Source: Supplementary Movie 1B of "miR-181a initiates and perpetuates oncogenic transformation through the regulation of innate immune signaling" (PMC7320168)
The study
The authors stably overexpress the microRNA miR-181a in human fallopian tube secretory epithelial cells, immortalized (hTERT, TP53 knockdown, mutant CDK4) but not transformed, and test what it does to growth, nuclei, cell division and genome stability. A scramble microRNA is the control; a third line also carries a miR-181a inhibitor.

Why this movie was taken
It is the miR-181a-overexpressing (FT237 pmiR-181a) example in a set of three live recordings of dividing cells; 1A is the scramble control and 1C the line with the inhibitor. Green is SV40-GFP (CellLight Nucleus-GFP, delivered by BacMam), a reporter used to follow the nucleus; it is not a chromosome marker. Grey is a transmitted-light image of the cells, type not stated. Single panel, inverted microscope, one image every 2 min; the printed clock runs from 0 to about 4 h 52 min. Scale bar 25 µm (label partly cropped).

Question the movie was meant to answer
What is the shape of the nucleus in this cell before division, and what are the nuclei like in its daughters afterwards?

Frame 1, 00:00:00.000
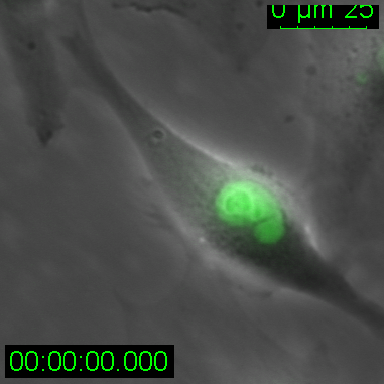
This is a single fallopian tube secretory epithelial cell, immortalized but not transformed, carrying excess miR-181a, a small RNA that lowers expression of its target genes. The nucleus is bounded by an envelope stiffened by a lamin meshwork, which together with chromatin normally keeps it a smooth oval. GFP bearing an SV40-type import signal is carried in through the nuclear pores, so it reports the compartment and its import, not the chromosomes. When the envelope breaks down at mitosis the reporter should spill through the cell, then collect again in whatever nuclei the daughters rebuild. The experiment asks whether miR-181a upsets nuclear shape and its inheritance through that cycle.

The cell is in interphase: it is spread and spindle-shaped with long processes, and GFP is concentrated in the nucleus with only a faint cytoplasmic haze. The nucleus is already abnormal, a main body with a rounded lobe about 8 µm across, set off by a sharp cleft. The lobe retains GFP, so its envelope is probably import-competent, though its signal peaks at only about two-thirds of the main body's, which may mean it is thinner or differs in content. Whether it is a bleb still joined to the main body or a separate large micronucleus cannot be settled here. A ring inside the main body shows in transmitted light but does not divide the GFP, so it is probably a nucleolus.

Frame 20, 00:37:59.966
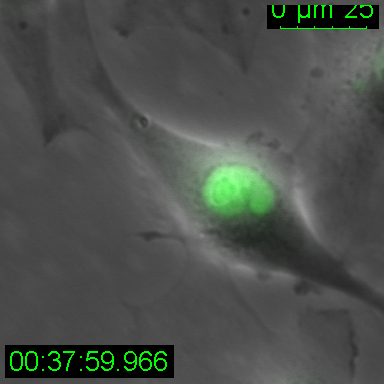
The cell is still in interphase, with its envelope intact: GFP stays concentrated in the nucleus and the cytoplasm holds only the same faint haze, so breakdown has not begun. The nucleus nonetheless changes shape. Over the 38 minutes the lobe gradually swings from the end of the main body to lie against its side, turning an elongated nucleus into a more compact, notched one.

The lobe keeps its GFP and moves with the main body, and the two look continuous around the outer side of the cleft. This favours a lobe of one nucleus over a separate micronucleus, although overlap in depth could look similar. The nucleus also moves a few micrometres toward the upper process, which narrows as the cell stays spread. Cytoskeletal forces transmitted through nuclear-envelope linkers probably rotate and reshape it; a softened lamina would make this easier, but lamins are not shown here. The persisting cleft suggests a stable deformity rather than a brief dent.

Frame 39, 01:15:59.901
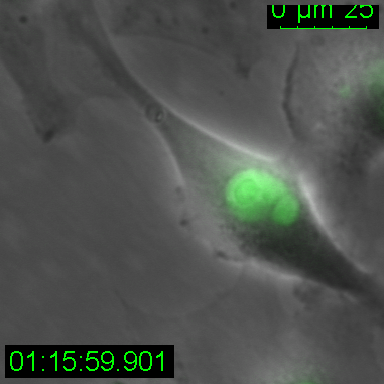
The cell is still in interphase, migrating rather than preparing visibly to divide: GFP stays sequestered in the nucleus and the cell remains spread. The nucleus reverses its earlier drift and moves about 7 µm toward the lower process, while the upper process tapers into a longer, thinner tail. Neighbouring cells barely shift, so this is real movement. The flank beside the nucleus draws in to a taut edge, then puts out a thin, ruffling margin again, probably cycles of actomyosin contraction and actin-driven protrusion.

The nucleus travels as a unit. Its cleft deepens a little but never closes, and the lobe keeps both its GFP and its place against the main body. That steadiness under shifting forces strengthens the case for a lasting deformity. GFP still runs without a resolvable dip along the outer side of the cleft, which fits a bridge of nucleoplasm, although overlap in depth would look the same. A ring in the main body persists throughout; if it marks a nucleolus, that also fits interphase.

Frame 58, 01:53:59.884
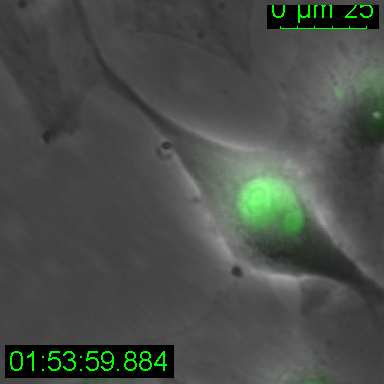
The cell remains in interphase and keeps remodelling its edges: GFP is still held in the nucleus, so the envelope has not broken down. The upper process narrows into a thin tail as the nucleus moves another 3-4 µm toward the lower process. The flank beside the nucleus draws in, spreads again with a dark, wavy ruffle from about 1:36 to 1:42, then withdraws to a taut edge. Actin protrusion alternating with actomyosin pulling probably explains this. Withdrawal and tapering could foreshadow mitotic rounding, but the cell is still clearly spread.

The main nuclear body looks rounder, while the lobe appears narrower and stays dimmer. By 1:48 transmitted light shows a margin around almost the whole lobe, yet GFP still passes from main body to lobe with hardly a dip. A lobed nucleus therefore remains the simpler reading; a large micronucleus pressed against or overlapping the main body could look the same, because this image does not resolve depth. Either way, the abnormality has persisted for nearly two hours before any division.

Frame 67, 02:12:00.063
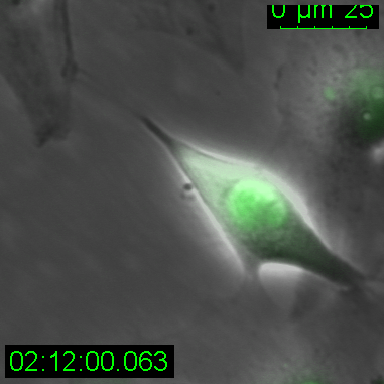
The cell is giving up its spread interphase shape and entering mitosis, and by the end of this interval its nuclear barrier is starting to fail. It first retracts its ruffling flank over about 14 minutes; then, between 2:10 and 2:12, the upper tail recoils roughly 15 µm, leaving a faint thread leading to a remnant beside a neighbour. The edges become taut and bright as the body thickens. Focal adhesions are probably disassembling while actomyosin tightens the cortex, as known in early mitotic rounding.

Most GFP is still in the nucleus, but from about 2:08 to 2:12 the nuclear signal falls by some 15% while the cytoplasmic signal rises by about 30% and the cell's total hardly changes. That pattern fits reporter leaking out, perhaps as pores are dismantled, though thickening also adds to the cytoplasmic signal. The nuclear ring fades into a mottled texture, so the nucleolus may be disassembling.

The lobe keeps its own rounded GFP outline throughout. Between 2:02 and 2:06 a shallow dip of about 10% appears between it and the main body, then largely disappears as the two press together. The dip hints at a narrow neck or a gap too fine to resolve.

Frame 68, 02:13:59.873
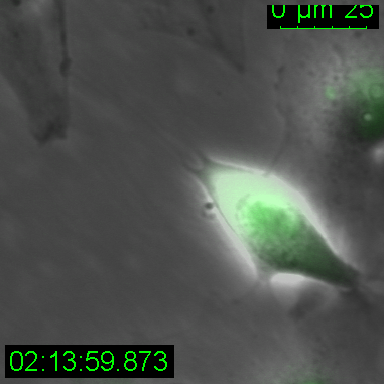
The cell is now in mitosis and its nuclear barrier is failing. Within two minutes the nuclear GFP falls by another 15% or so while the cytoplasmic signal climbs by about a quarter, continuing the leak that began minutes earlier; in transmitted light the nucleus loses its smooth outline and becomes a ragged, granular patch. Mitotic kinases are known to dismantle pores and lamina at this stage. Some GFP remains concentrated where the nucleus was, so mixing is incomplete.

The upper tail recoils roughly another 20 µm, leaving thin threads that are probably retraction fibres, while the lower process stays anchored. With the nuclear change, this favours mitotic rounding over migratory tail release. The nuclear region shifts about 6-7 µm toward the anchored end.

The lobe is still there: GFP shows a main body and a smaller rounded lobe beside it, both fading against the brightening cytoplasm. The two lose reporter together, so neither envelope clearly outlasts the other. This reporter cannot show whether chromatin in the lobe joins the main chromosomes.

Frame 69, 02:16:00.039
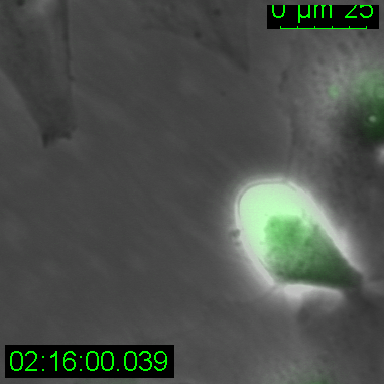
The cell completes the loss of its nuclear barrier while rounding up. GFP now extends through the whole cell, cytoplasmic signal levels off, and the separate outlines of main nucleus and lobe, still visible two minutes ago, are gone. What remains is a soft central glow without an edge, as expected where a thickening cell is deepest. From first leak to no outline takes about 4-6 minutes.

The cell also pulls its free end toward the end that still holds. In two minutes the upper end retracts a further 11-12 µm or so, and its tapered tip becomes a smooth, taut dome, while the lower process stays anchored and leaves the cell teardrop-shaped. Actomyosin tension in the cortex and rising internal pressure, known from other rounding cells, probably drive this; the lower adhesions seem to be resisting.

The granular patch left behind probably mixes chromosomes with crowded organelles. No metaphase plate is resolved, and the fate of the lobe's contents remains unknown.

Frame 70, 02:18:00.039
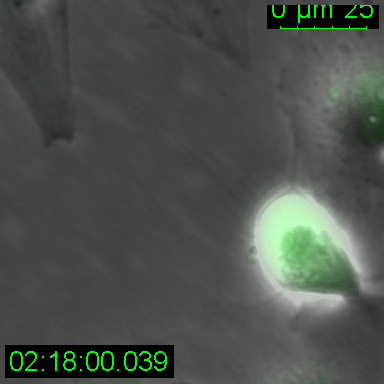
The cell keeps rounding up in mitosis, but more slowly: its free end draws in about 5 µm, against 11-12 µm in the previous two minutes. The lower process now shortens too, and its flank bulges as the body settles over the remaining attachment, turning the teardrop into a stubbier, tilted oval. Cortical tension and internal pressure probably still drive this, while the adhesion at the lower tip holds. The dome has become slightly peaked where a thin thread runs toward the upper neighbour, so a retraction fibre may still tether it there.

GFP remains spread through the cell and no nucleus has re-formed, as expected with an open envelope. The granular region travels with the body, and its upper part now looks like a denser rounded mass about 10 µm across. That could be chromosomes gathering in prometaphase, but crowded organelles or uneven cell thickness could look the same. Neither a plate nor any trace of the lobe can be distinguished.

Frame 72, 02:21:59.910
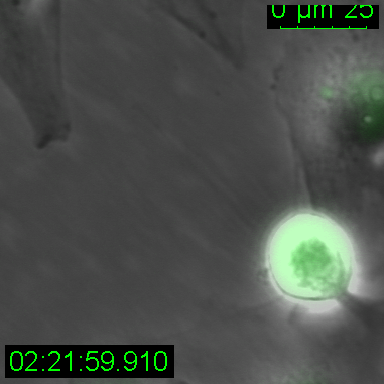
The cell nearly completes mitotic rounding, changing from a tilted oval into an almost spherical body about 25 µm across. Most of the change comes by 2:20, when the tapered lower end swells; over the next two minutes the remaining shoulder draws in, leaving a small corner and a narrow tether where the process was. Cortical tension, balanced by internal pressure, probably now acts nearly evenly around the cell. A thin strand still leads toward the upper neighbour, probably a retraction fibre; such fibres are known in other cells to guide spindle orientation and later respreading.

GFP still fills the cell with no nucleus re-formed, about eight minutes after apparent envelope breakdown. As the lower end thickens and brightens, the knobbly mass, about 11 µm wide, stands out more clearly above looser granular material. Its persistence makes gathering prometaphase chromosomes more plausible, though clustered organelles or optical effects of the thick cell remain possible. No plate is resolved, and the lobe's chromatin, if any, cannot be followed.

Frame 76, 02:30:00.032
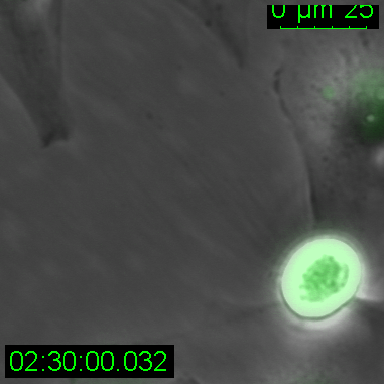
The cell stays in mitosis, probably prometaphase, with chromosomes being rearranged but not yet separated: GFP still fills the cell and no nucleus has re-formed, 16 minutes after apparent envelope breakdown. The haze beside the lower tether clears by 2:24, leaving a dense mass with a strip below it and a curved strand alongside. By 2:30 the strip has largely merged with the mass, now knobbly and about 16 µm long, while the strand remains mostly separate. Microtubules gathering condensed chromosomes would explain this, and strengthens the chromosome reading; organelles or thick-cell optics could still contribute. The strand might be unaligned chromosomes, but nothing ties it to the lobe.

The near-sphere becomes a tilted oval from 2:26 and settles about 7 µm toward its lower attachment, where the tether thins. Residual adhesions probably bias the cortex. The mass lengthens roughly along the cell's long axis, whereas a plate commonly lies across it, so I would not call metaphase yet.

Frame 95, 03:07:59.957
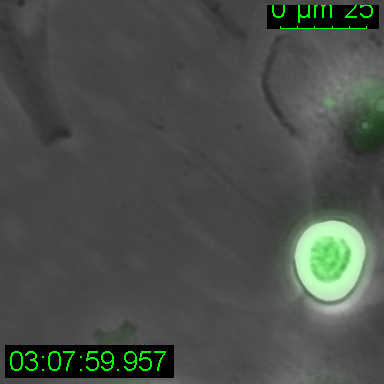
The cell is held in mitosis before chromosome separation: about 54 minutes after apparent envelope breakdown, GFP still fills it, no nucleus has re-formed and no furrow appears. Many cultured human cells reach anaphase in 20-40 minutes, so the spindle checkpoint may be waiting for chromosomes to attach. One cell cannot show that miR-181a causes this, and imaging stress could also slow it.

The mass loosens to about 18 µm long by 2:36, then compacts by 3:08 into a rounded 12-13 µm cluster with concentric, curved strands. Such order strengthens the chromosome reading. It could be a prometaphase ring or a metaphase plate seen nearly face-on, so the earlier elongation was a poor guide to plate orientation. The separate strand now hugs the cluster's edge, no longer clearly unaligned.

Side strands taut until 2:48 later fade as the cell shifts about 5 µm back up, probably because attachments loosen. The upper neighbour extends a ruffling edge nearby.

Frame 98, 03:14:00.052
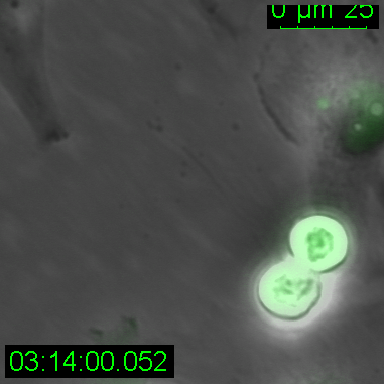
The cell passes the spindle checkpoint and divides, entering anaphase about 56 minutes after apparent envelope breakdown. By 3:10 it is elongating with a slight waist, and a paler part of the mass emerges below the main cluster. By 3:12 two masses lie on either side of a furrow, and by 3:14 two rounded daughters are joined at a narrow neck. In other cells, separase cuts cohesin, microtubules pull the chromatids apart, and RhoA drives an actomyosin ring at the midzone. The mass splitting in step with the furrow makes the chromosome reading much firmer and suggests the ordered cluster was a plate seen obliquely.

The two sets differ: the upper stays compact, while the lower is looser, broader and forked. At 3:12 they still meet in the furrow, so lagging or bridging chromatin is possible, but a tilted spindle would also make them overlap. No strand is visible across the neck by 3:14. GFP has not gathered into either daughter's chromosomes, so import-competent nuclei have not yet re-formed.

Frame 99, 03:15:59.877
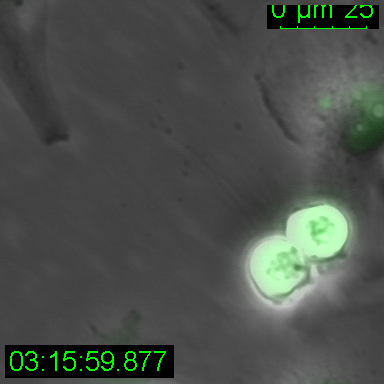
The daughters are in late anaphase or telophase, with the furrow largely closed and their edges beginning to relax. A pale boundary now separates them along a flattened contact, and both lose their round outlines: the upper daughter bulges on its furrow side, and thin dark margins appear along their lower flanks. Falling cortical tension and early re-adhesion probably explain this, though polar blebbing could look similar. The pair rotates about 15° while staying roughly 15-16 µm apart, so it is pivoting, not separating further. Abscission cannot be judged.

The upper chromosome set opens into an irregular, forked patch, which weakens the earlier contrast between a compact and a loose set. The lower set stays scattered, with one clump and a dense 2-3 µm spot close to the sister. These could be lagging chromatin that later forms a micronucleus, but a fold of furrow cortex could also make the spot. GFP has not concentrated around either set, so import has not visibly resumed.

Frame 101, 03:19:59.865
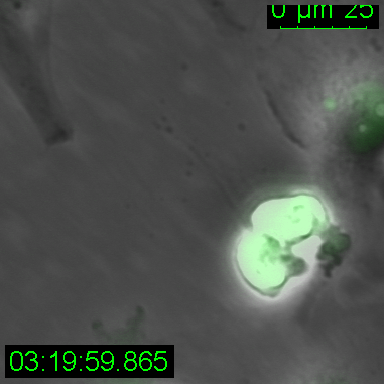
The daughters are leaving mitosis and starting to respread, putting out knobbly protrusions from one flank. By 3:18 these ring the cleft; by 3:20 the upper daughter holds an irregular extension about 10 by 14 µm, while the lower one makes a smaller, rounded lobe. Their faint GFP fits thin cytoplasm. Actin-driven ruffling and blebbing, with renewed adhesion, probably drive this, and growth over four minutes beside the contact favours respreading over transient polar blebbing. The bodies press closer along their contact and move several micrometres away from the upper extension, which may be anchored.

The upper chromosome set fades to a few curved traces, possibly by decondensing, though tilt or focus could also hide it. The lower set now overlaps the protruding edge. Because the dense spot near the sister merges with that outgrowth, it was more likely a cortical fold than lagging chromatin. GFP is still too bright throughout to reveal re-formed nuclei.

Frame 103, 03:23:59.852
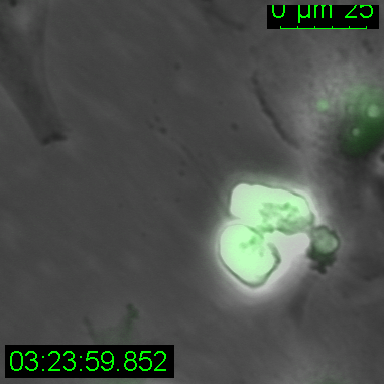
The daughters are still in a blebbing, contractile phase as they leave mitosis, so I would revise my earlier preference for steady respreading. The lower daughter's lobe persists at 3:22 but is drawn in by 3:24, leaving a firm, angular edge. Meanwhile the upper daughter's extension gathers into a round, GFP-containing body about 8-9 µm across, with knobbly material below, joined by a narrow neck. Pressure probably pushed cytoplasm out where the cortex was weak, and actomyosin is now retracting or reshaping it. The extension may still be adherent, because the daughters move about 3 µm from it beyond the field's drift. Nothing shows whether it holds chromatin.

The upper daughter flattens and lengthens along the contact. Near its inner side an oval, ring-like outline about 8 µm wide appears at 3:22, then becomes a coarse patch. This could be reorganizing chromatin or an early nucleus, but surface folds could mimic it. Neither daughter shows GFP concentrated in a nucleus, so nuclear shape remains unreadable.

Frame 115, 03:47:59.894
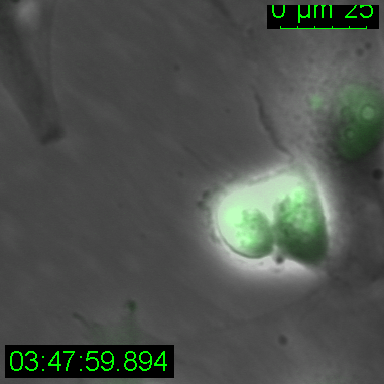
The daughters move from contractile blebbing into re-adhesion and begin to rebuild nuclei, which reappear in several pieces. GFP, still without discrete bodies at 3:28, gathers faintly into them by about 3:40, some 30 minutes after anaphase. By 3:48 the upper daughter has an elongated bar, a shorter patch toward its far edge and a faint small spot, while the lower daughter has two or three rounded bodies. Gathering against the cytoplasm fits renewed import through new envelopes. Separate bodies at first appearance suggest envelope formed around dispersed chromosome groups, although narrow connections could join them.

The upper daughter draws in or flows into its extension: the narrow neck thickens by 3:28, and by 3:40 the knobbly body has become the tapered end of a wedge-shaped cell, which lengthens to about 25 µm. The extension thus stayed part of that daughter and probably served as a foothold, which restores some weight to respreading. The lower daughter first rounds, then puts out a thin, beaded margin by 3:48 as actin protrusion probably resumes.

The pair pivots to lie side by side. A deep notch remains on one side, but the boundary on the other fades after 3:36. Overlap and the bright optical halo could hide it; partial furrow regression is also possible, so completed cytokinesis is unproven.

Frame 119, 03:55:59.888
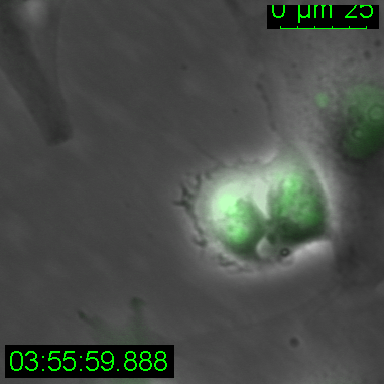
The daughters are respreading while import sharpens nuclei that are already in several pieces. GFP bodies stand out more strongly from the cytoplasm than at 3:48. The lower daughter holds three joined or touching bodies: two bright, rounded ones and a dimmer one between them on the side toward its sister. The upper daughter holds a bright bar with a small spot about 3 µm across beside its end, and two dimmer bodies near its far edge. The same pattern has now lasted for minutes in both daughters, which favours real compartments over passing halo; whether the touching ones share an envelope is unresolved.

The lower daughter's beaded margin grows into a dark, ruffling fringe around its free side, reaching about 9 µm outward once drift is allowed for, while its taut, rounded edge softens. Branched actin and new adhesions probably drive this as mitotic cortical tension fades. The upper daughter's dark lower end draws up about 7 µm into a concave edge pinned at one corner, probably under actomyosin tension between adhesions. A small pale bulge, possibly a bleb, appears in the notch beside the junction.

As the cells flatten and the halo weakens, a pale wedge between them becomes easier to see, narrowing to a dark junction. This makes furrow regression less likely, but abscission is unproven.

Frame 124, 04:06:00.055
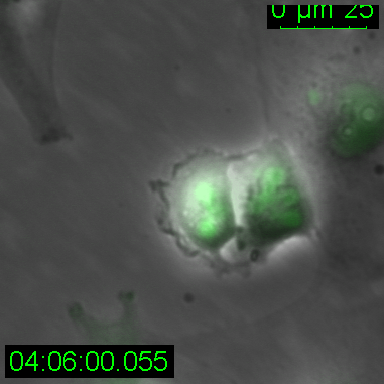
The daughters keep respreading while their divided nuclei continue to import GFP. The compartments seen ten minutes ago keep their number and arrangement, and their contrast with the cytoplasm rises further. In the lower daughter two bright bodies roughly 10 µm apart are linked by a waist, with a dimmer third body beside it toward the sister. In the upper daughter a knob with a small spot beside it tapers into a bar that points toward the sister, and two bodies near the far edge now stand apart from it. This steady pattern favours lobed or fragmented nuclei. The image cannot show whether touching parts share one envelope, so micronuclei stay unproven.

The lower daughter leads the spreading: beyond field drift it advances about 5 µm, and its ruffling margin extends around toward its sister, probably by actin protrusion. The upper daughter stays pinned at its lower corner, so the pale cleft between them lengthens and sharpens. This argues further against furrow regression, but the dark junction persists and could hold an uncut bridge. The pale bulge beside it lasts throughout, too long for a typical bleb; it is more likely a gap or thin lamella.

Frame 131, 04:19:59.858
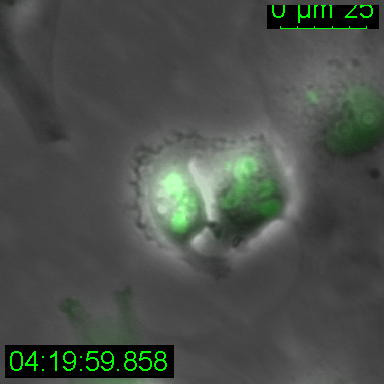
The daughters' nuclei stay lobed or fragmented an hour after anaphase and are not rounding up into single smooth ovals. In the upper daughter, the knob resolves from about 4:10 into a rounded compartment about 7 µm across, with an inner ring in transmitted light that is probably a nucleolus. It still joins the bar running toward the sister, and a spot about 3 µm across sits beside it. Two further bodies near the far edge, the larger a smooth oval, are set off by clear dips in GFP; both hold reporter, so each probably has an import-competent envelope, and they are good micronucleus candidates, though a thin bridge could be hidden. The lower daughter's three bodies form a beaded chain about 18 µm long, while pale spots beside it are probably vacuoles. In other cells each segregating chromosome moves separately, so forming one nucleus requires envelope assembly to be coordinated with spindle disassembly (PMC7289584). Envelope closing around scattered chromatin could explain what is seen here.

The pair advances about 6-7 µm beyond drift behind the ruffling margin, dragging the upper daughter's pinned corner along. That margin now spans the upper end of the cleft, so overlapping lamellae or shared cytoplasm remain possible, and abscission is unproven.

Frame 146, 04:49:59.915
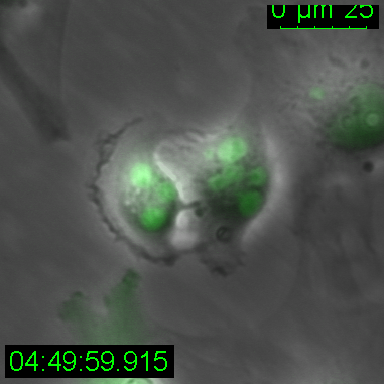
The daughters are settling into interphase with nuclei split into several rounded, GFP-retaining compartments, and 96 minutes after anaphase these are becoming more distinct rather than merging. The lower daughter has three bodies, two about 7-8 µm across and a slightly dimmer one of about 6 µm nearest its sister; from about 4:38 to 4:46 that middle body pulls clear of its neighbour, and GFP drops between them. The upper daughter has about six: a knob of about 8 µm still joined to two smaller bodies that reach toward the sister, a 3 µm spot that separates from the knob, and two bodies near the far edge. Retained GFP suggests import-competent envelopes, probably assembled around dispersed chromosome groups. Temporary early-G1 folding looks less likely and multinucleation or micronuclei more likely, though hidden bridges remain possible. The abnormal mother thus yields two abnormal daughters, but one cell cannot assign the cause to miR-181a.

The lower daughter's margin advances about 12 µm, and from 4:44 the upper daughter ruffles at its formerly pinned corner. As their nuclear regions move about 4 µm apart, the dark junction draws into a thin strand between pale gaps, probably an intercellular bridge. Furrow regression now looks unlikely, but abscission is not visible.

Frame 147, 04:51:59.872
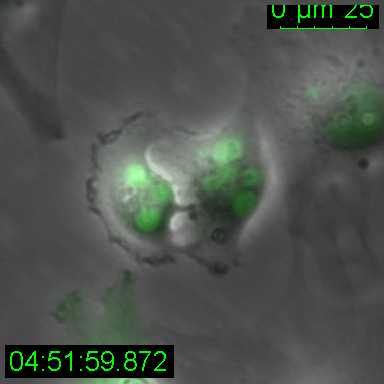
The daughters hold their arrangement over these last two minutes: beyond field drift, their nuclear compartments barely move, and only the actin-rich margins remodel. The lower daughter's ruffles fold into thicker loops, while the upper daughter's broad, ragged ruffle at its formerly pinned corner narrows to a thin, dark edge.

The lower daughter keeps three rounded GFP-retaining bodies, now separated from each other by clear drops in signal. The upper daughter keeps about six: its knob joined to two smaller inner bodies, the small spot beside the knob, and two bodies near the far edge. At 98 minutes after anaphase they show no sign of merging, which fits stable multinucleation or micronuclei, though thin connections and DNA content remain unseen. So a mother with a lobed or micronucleated nucleus produced two daughters whose nuclei are more fragmented than hers; whether miR-181a is responsible cannot be told from one cell.

The dark strand still joins the daughters, with a denser spot near its upper-daughter end that might be a midbody. The furrow has held, but abscission is not seen before the recording ends.

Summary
The nuclear envelope and its pores concentrate SV40-GFP in the nucleus. Envelope loss releases the reporter, and rebuilt, import-competent envelopes gather it again. From 0:00 to about 2:10 this miR-181a-overexpressing cell is in interphase, migrating and ruffling, while its nucleus keeps a rounded, GFP-retaining lobe behind a cleft. GFP begins to leak at about 2:10-2:12 as the tail recoils; main body and lobe fade together and lose their outlines by 2:16, marking mitotic entry. The cell rounds by 2:22, probably through cortical actomyosin tension and internal pressure. A mass, probably the chromosomes, rearranges and compacts by 3:08. It splits as a furrow forms at 3:10-3:14. The daughters bleb, then re-adhere and respread. GFP gathers again from about 3:40, probably by renewed import, and from the start it collects in several bodies per daughter. These become more distinct by 4:52. A thin strand still joins the daughters, so abscission is not seen.

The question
The movie answers this well for overall shape, less so for nuclear structure. Before division the nucleus is not a smooth oval. It has a main body and a dimmer lobe about 8 µm across, distinct from 0:00 until envelope breakdown at about 2:14. GFP runs almost unbroken between them, apart from a shallow dip at 2:02-2:06, so one lobed nucleus is the simpler reading, but an overlapping micronucleus cannot be excluded. Afterwards both daughters are more fragmented: one has three rounded bodies, the other about six, some still joined (clear by 3:56, persisting to 4:52). Multinucleation or micronuclei are likely, but thin bridges and DNA content are unseen. In the companion scramble and inhibitor movies, a mother with one rounded nucleus gives daughters with one compact, mostly oval nucleus each. That contrast fits a miR-181a effect, but there is one division per line, and this mother was already abnormal.

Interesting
From full GFP release to anaphase takes about 54 minutes here, against roughly 32 in the scramble movie and 43 in the inhibitor movie. Poor chromosome attachment could be holding the spindle checkpoint, but three single cells could simply vary. Micronuclear chromatids in RPE-1 cells misalign without lengthening mitosis (PMC6051344), so chromatin from the lobe need not be the cause. Time many cells per line with labelled chromosomes, with and without an Mps1 inhibitor.

Compartments of similar size differ in GFP: the larger far body in the upper daughter is about 40% dimmer than the lower daughter's bodies at 4:48. They could differ in import, envelope integrity or chromatin content, though depth and focus also matter. Confocal imaging with a DNA dye, lamin B1 and an import reporter, plus photobleaching to test for connections, would help.

A dark strand persists between the daughters to the end, about 98 minutes after anaphase. It is probably an intercellular bridge. Trapped chromatin can delay abscission for several hours in other cells (PMC8699595), but bridges can last this long without it. Longer imaging with tubulin and midbody markers, and LAP2β or BAF for chromatin bridges, would test it.

